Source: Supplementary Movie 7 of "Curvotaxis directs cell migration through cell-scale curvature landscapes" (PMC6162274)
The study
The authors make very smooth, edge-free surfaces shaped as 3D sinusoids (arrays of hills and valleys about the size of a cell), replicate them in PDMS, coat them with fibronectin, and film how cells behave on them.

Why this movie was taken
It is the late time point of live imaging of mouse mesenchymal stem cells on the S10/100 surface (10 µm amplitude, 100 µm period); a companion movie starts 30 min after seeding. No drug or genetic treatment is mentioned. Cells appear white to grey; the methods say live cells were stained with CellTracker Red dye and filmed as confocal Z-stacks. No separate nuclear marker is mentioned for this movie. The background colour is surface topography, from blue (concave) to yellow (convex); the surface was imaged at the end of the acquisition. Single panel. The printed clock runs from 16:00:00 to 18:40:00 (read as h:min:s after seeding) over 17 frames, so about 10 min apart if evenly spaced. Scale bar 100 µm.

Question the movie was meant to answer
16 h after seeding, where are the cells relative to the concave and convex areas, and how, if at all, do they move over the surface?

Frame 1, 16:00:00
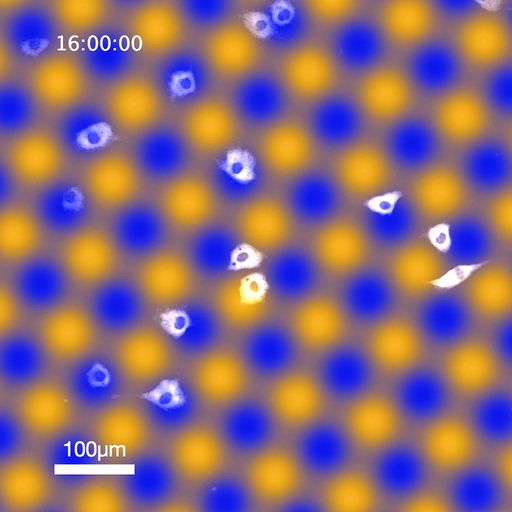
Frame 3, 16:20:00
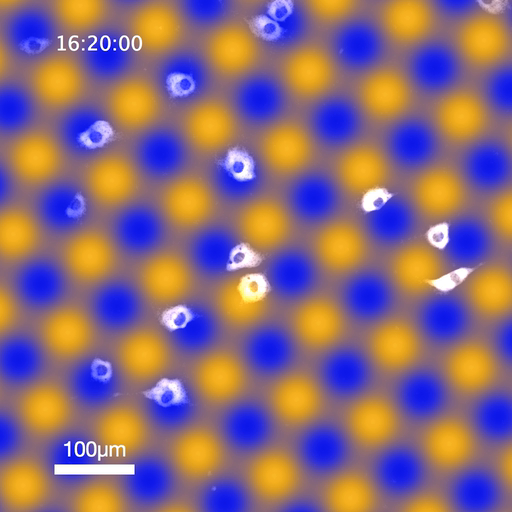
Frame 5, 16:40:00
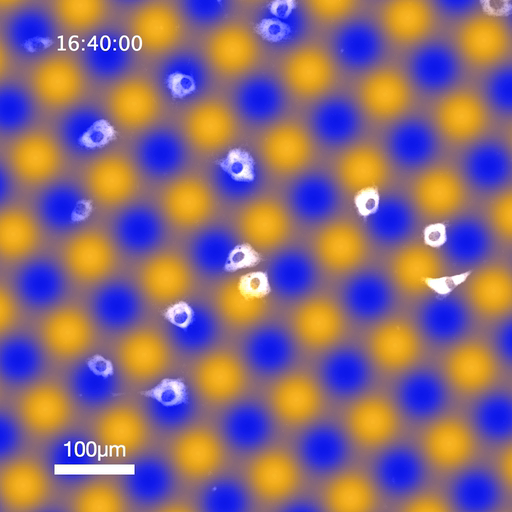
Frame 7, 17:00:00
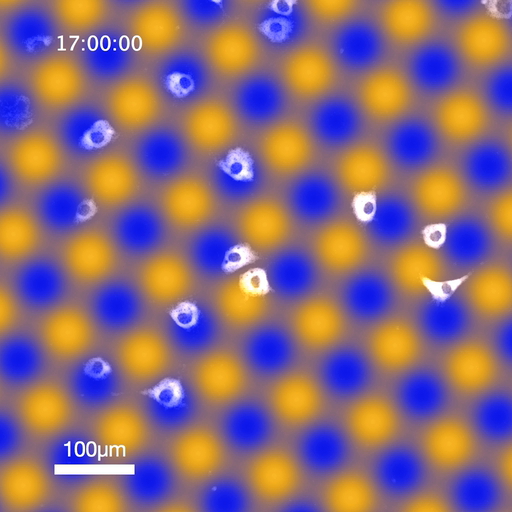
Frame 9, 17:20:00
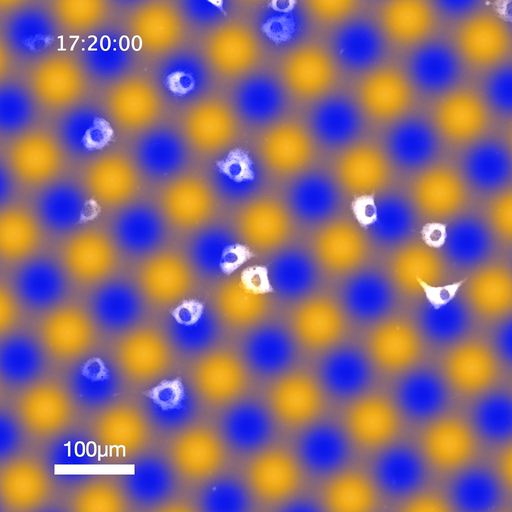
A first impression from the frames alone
Saddles between neighbouring pits may be a second resting place. Seen: three cells that are not in pits at the end lie close to a pass between two adjacent pits, each within roughly 5-15 µm of it. They arrive by different routes: two climb out of pit walls and one comes down from a convex area, and the last slows or stalls there. Two saddles occur per unit cell, so discs of 15 µm radius around them cover only about 14% of the surface (calculated from the 100 µm period). Inference: the saddle may balance upward and downward curvature cues, because its mean curvature is near zero. It could hold cells or act as the gateway for pit-to-pit transfer without crossing a hilltop. The set of cells was chosen after looking, the spindle cell left a saddle region for a pit, and the other outward-moving dim cell is not close to one, so this is only a hypothesis.

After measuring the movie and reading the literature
Passes between pits: gateways, resting place unproven
Three of 12 tracked stem cells end beside the low passes between neighbouring pits, but no more often than cells at that height would by chance; the passes as routes between pits are already in the paper, and a hint that cells slow there rests on six cells.

What failed first: a resting place needs more cells at saddles than their height predicts, and that test came out against it or null in all three movies measured. A second test, slowing at saddles, is mixed. Dwell times in many cells could not be tested on these films.

Mouse stem cells on this egg-box surface settle in pits. The first reader saw three cells outside pits finish next to a saddle, the low pass between two pits. The positions are real: in 3 of 12 reliably tracked cells the nucleus ends 7, 12 and 15.5 µm from a saddle, with no meaningful drift. The routes are less clean: only the dim cell clearly leaves a pit, and the rounded cell starts 19 µm from its saddle. The hill cell slows; the rounded cell does not stall late.

The 14% baseline is the main problem. At mid-height, 55-58% of the surface is within 15 µm of a saddle, so three of three has p about 0.18 before allowing for choosing the cells afterwards. Height-matched occupancy is 16.3% against 11.1% in Movie 7, 9.7% against 13.3% in Movie 6 (both intervals include zero) and 9.8% against 9.8% in Movie 4. Zero mean curvature also runs along the whole mid-height grid, not only through saddles (inference from geometry; map).

Evidence on the other side: on the 100 µm surface, cells near saddles are slower than at the same height elsewhere (6.8 against 16.8 µm/h in Movie 7; 9.8 against 11.3 in Movie 6), in 5 of 6 within-track comparisons. That is not significant, mixes place with time, and one cell (the spindle) goes the other way. On the 30 µm surface the few saddle positions are fast (22.6 against 8.3 µm/h), but from only five positions, and still higher positions are faster.

Gateway: in Movie 4 all 12 hops (5 tracks) went to an orthogonal neighbour pit; the interpolated path came within 0.15 period of a saddle in 10 of 12, and two passed higher on a hill flank. No complete hop occurred in Movies 6 or 7, so on this surface the gateway rests on the paper, which states that cells move valley to valley through cols and marks col migration and stopping events in Fig. 3j.

Nearest work: the source paper; PMC12137650 summarises it as avoidance of saddle points, and PMC9984480 finds bone cells prefer saddles to convex regions. What is left as new is only the unproven slowing, about 18% likely. Mechanism is untested.

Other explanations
1. Weak slowing or metastable hold at saddles on the 100 µm surface (about 20%). For: 5 of 6 within-track comparisons slower near saddles, and 6.8 v 16.8 µm/h at matched height in Movie 7; F within 15 µm for 15 of 17 frames; positive non-significant occupancy in Movie 7. Against: no occupancy excess in Movie 6 or 4; spindle cell G leaves a saddle for a pit and is fast near it (22.5 µm/h); within-track tests do not separate place from time, since C slows with time as it leaves its pit.
2. Poorly spread or inactive cells stalled wherever they are, saddle incidental (overlaps with the others, about 25%). For: F is round, C dim; in Movie 6 a bright round cell stays on a hill throughout (z 2.0 to 1.8 in half-amplitudes). Viability and spreading not tested.
3. Contact with neighbour H holds hill cell I (about 15% for that one cell). Seen side by side; effect inferred.
4. Drift or misregistration (<3%): checks exclude drift; a constant offset between the end-of-run surface image and cells cannot be fully excluded.

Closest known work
PMC6162274 (source, passages read): nearest. Same cells, surface and film; col migration and stopping events. No saddle occupancy or saddle speed.
PMC12137650 (opened, passages): T-cell model; says of the source experiments that cells avoid the convex and the saddle points, opposite to a resting place, in one sentence and without new data.
PMC9984480 (opened, passages): preosteoblasts prefer areas with at least one concave direction, saddles included, over convex ones. Differs: collective, days, other geometries.
PMC12502368 (opened, passages): review; no saddle resting state in what I read.
Left as new: only the unproven slowing near saddles on S10/100 (5 of 6 tracks).

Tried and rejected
Whole-plane 14% null: ignores height. Drift: negligible. Nuclear v centroid tracking: same conclusion. 'Cells cross saddles fastest': withdrawn, since it rests on 5 positions of Movie 4 and higher positions were faster. Saddle excess within the mid-height band of Movie 4: nearest quartile 10.5% v 25% by chance, 114 autocorrelated detections. Complete pit-to-pit hops on S10/100: none in Movies 6 and 7, so the gateway cannot be confirmed here on this surface. Cell M dropped (unstable identity). Movies 3 and 5 not quantified.

